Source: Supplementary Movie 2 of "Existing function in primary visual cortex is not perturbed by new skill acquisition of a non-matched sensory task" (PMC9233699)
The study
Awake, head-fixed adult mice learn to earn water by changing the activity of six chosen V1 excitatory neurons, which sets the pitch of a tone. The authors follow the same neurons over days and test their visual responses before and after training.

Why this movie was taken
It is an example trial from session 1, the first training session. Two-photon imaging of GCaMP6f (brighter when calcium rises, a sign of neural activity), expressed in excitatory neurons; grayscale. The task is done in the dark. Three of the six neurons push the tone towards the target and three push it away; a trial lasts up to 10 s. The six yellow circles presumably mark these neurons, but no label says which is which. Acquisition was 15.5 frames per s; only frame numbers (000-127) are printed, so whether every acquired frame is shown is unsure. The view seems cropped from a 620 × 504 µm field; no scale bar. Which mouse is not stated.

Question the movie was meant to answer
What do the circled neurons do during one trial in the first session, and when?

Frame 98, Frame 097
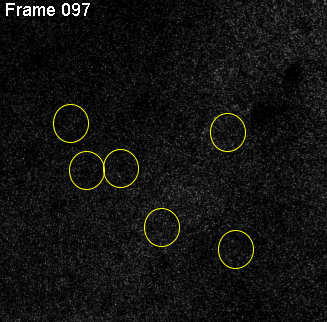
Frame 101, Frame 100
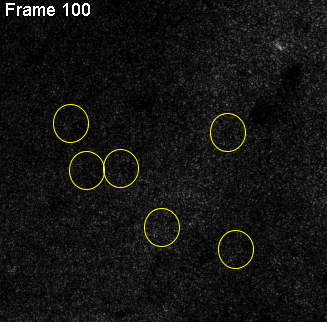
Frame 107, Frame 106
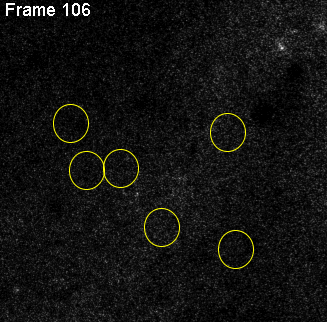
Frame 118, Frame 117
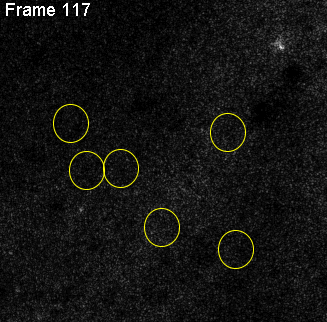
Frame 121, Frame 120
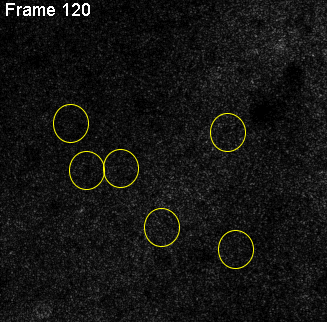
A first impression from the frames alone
An uncircled structure becomes active in repeated rounds only after the chosen neuron's bout has ended. Seen: the site is dark through clock 097, distinct at 100, weaker around 104-105, bright at 107-108, strong again at 112-117 and mostly gone by 120. A compact, sometimes elongated core sits in a fainter halo about as wide as a soma. A single brief GCaMP6f transient would normally not last this long (established knowledge). Onset comes a few frames after the circled cell beside the touching pair has faded, and about 29 frames after its peak. Earlier notes found the same order in both later-session clips and no such activity in the selection recording. Inference: this may be a cell or dendrite driven by the outcome (target hit, water, licking or the end of the tone), which would be a non-visual signal in V1 in the dark. Coincidence remains possible from one trial.

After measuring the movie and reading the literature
Bystander V1 spot active mostly after target hits
In three example trials from one mouse, an uncircled spot in visual cortex was active mainly in the four seconds after the mouse hit its target, but three trials cannot show whether this reflects reward, movement or chance.

What cannot be tested here comes first. The clips carry no lick, water or running times, and all three trials are hits. Whether this site follows reward, movement or simply time in the trial is open.

What is seen is firm. In the session-1 movie an uncircled spot beside a vessel stays at noise until about clock 098, brightens in three rounds near 101, 107 and 113, and has nearly gone by 120. Its bright core and dim halo change together, consistent with one soma or thick process slightly off the plane.

The supplementary figure places the target hit at frames 64, 76 and 124 of the three trial clips, and each clip then runs about four seconds, the time allowed for licking up water. In 3 of 3 clips the spot's largest bout comes after the hit. First sustained activity is 2.3, 1.0 and 1.9 seconds after it. In 2 of 3 clips it is silent beforehand. In the last session it has a small event before the hit, about as large as its first one afterwards, and its large bout begins only 3.4 seconds after. Starting after the bout of DP1, the positively weighted direct neuron, has ended is true of 1 of 3 clips.

Is this more than chance? My shift tests gave very small p values, but they exaggerate, because one bout can slide a long way and still fall after the hit. Counting placements from a check gives about 0.011 for the three clips together, 0.03 across the three sites active in all clips, and no significance across all 45 active sites. The 65-second unrewarded recording shows no activity at the site although DP1 fires, which helps, but its focal plane matches less well.

An outcome-period signal is therefore the best single reading, only moderately likely. Licking or running is as good a cause as reward: the background image changes slightly after the hit in all three clips. Axial motion is unlikely but not excluded, since in the learning-point clip the site brightens as background similarity falls.

The parts of the paper I opened analyse non-driver neurons at the moment of success, not afterwards, and a reviewer's request for reward-aligned timing was answered with correlations. Mouse V1 layer 2/3 neurons that peak at reward without a visual landmark are already known, while other paradigms saw no V1 response to reward itself. What remains new is one site, in three chosen trials from one mouse. Aligning it to hits, misses, first licks and running over all trials would decide.

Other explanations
These overlap: 1 and 4 are mechanisms, 2 and 3 are alternatives to any outcome link.
1. Licking, running or arousal rather than reward (about 35%). For: trials start only when the mouse is still; held-out background similarity falls after the hit in 3 of 3 clips, 0.715 to 0.698, 0.710 to 0.682, 0.712 to 0.682; another uncircled site (318, 27) also leans post-hit (by the same optimistic test). Against: nothing measured.
2. Chance timing of a spontaneously active cell (about 35%). For: three trials, one pre-hit event, about 0.5 after correction for 45 sites. Against: Movie 1 silence, joint 0.011 uncorrected.
3. Axial motion (about 8%). For: local image similarity around the site fell most in LP, 0.87 to 0.66 (reference not held out), and the held-out index anticorrelates with the site in LP (r = -0.52). Against: r = 0.25 and 0.04 in the other two clips; the core rises 57-142 grey levels above its local ring.
4. Delayed drive from DP1 (about 15%). For: main bout follows DP1 onset in 3 of 3 clips. Against: three strong DP1 bouts in Movie 1 with nothing at the site, weakened by the plane mismatch.
5. Tone response (about 3%). Against: the paper found no V1 cell modulated by the pitches when tested after learning.

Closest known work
Nearest, opened (passages): PMC6137817, Pakan et al. 2018. Layer 2/3 V1 GCaMP6f neurons respond at the expected reward location without the visual landmark and peak at the reward event on early and default rewards; licks outside the zone did not explain it. Same: outcome-related V1 activity not explained by a visual cue. Differs: trained navigation, populations, measured rewards. Left as new: only an example in a V1 BCI in the dark, one site, three trials, with reward untested.
PMC13752079, opened (passages): V1 units modulated around reward, mostly suppressed, including a late profile (+1.4 s); authors raise lick and arousal confounds. Differs: visual task, spikes.
PMC7973048, opened (passages): V1 reward-timing activity after visual cues; states the reward itself did not evoke V1 activity there, which goes against a simple reward response.
PMC9247711, abstract only: frontal axons in V1 associated with licking.
PMC7889580, abstract only: widefield BMI with visual cursor.

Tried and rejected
Withdrawn: my first-draft use of the circular-shift and family-wise p values as strong evidence, for the reason given under best explanation. First drift check returned zeros because the drawn circles dominate registration; repeated with circles masked. The local similarity fall in a check had a reference that included pre-hit frames; the held-out, whole-field version falls by only 0.02-0.03, though it covers a larger area than the local one. That index is not usable in Movie 1 (7% of pixels left). Movie 1 silence may be partly a plane difference: local similarity to the trial clips 0.65-0.72 against 0.80-0.86 among them, and it was sampled at every second frame. No further test was run at revision because the call budget was nearly used up; the placement counts are arithmetic on a check.

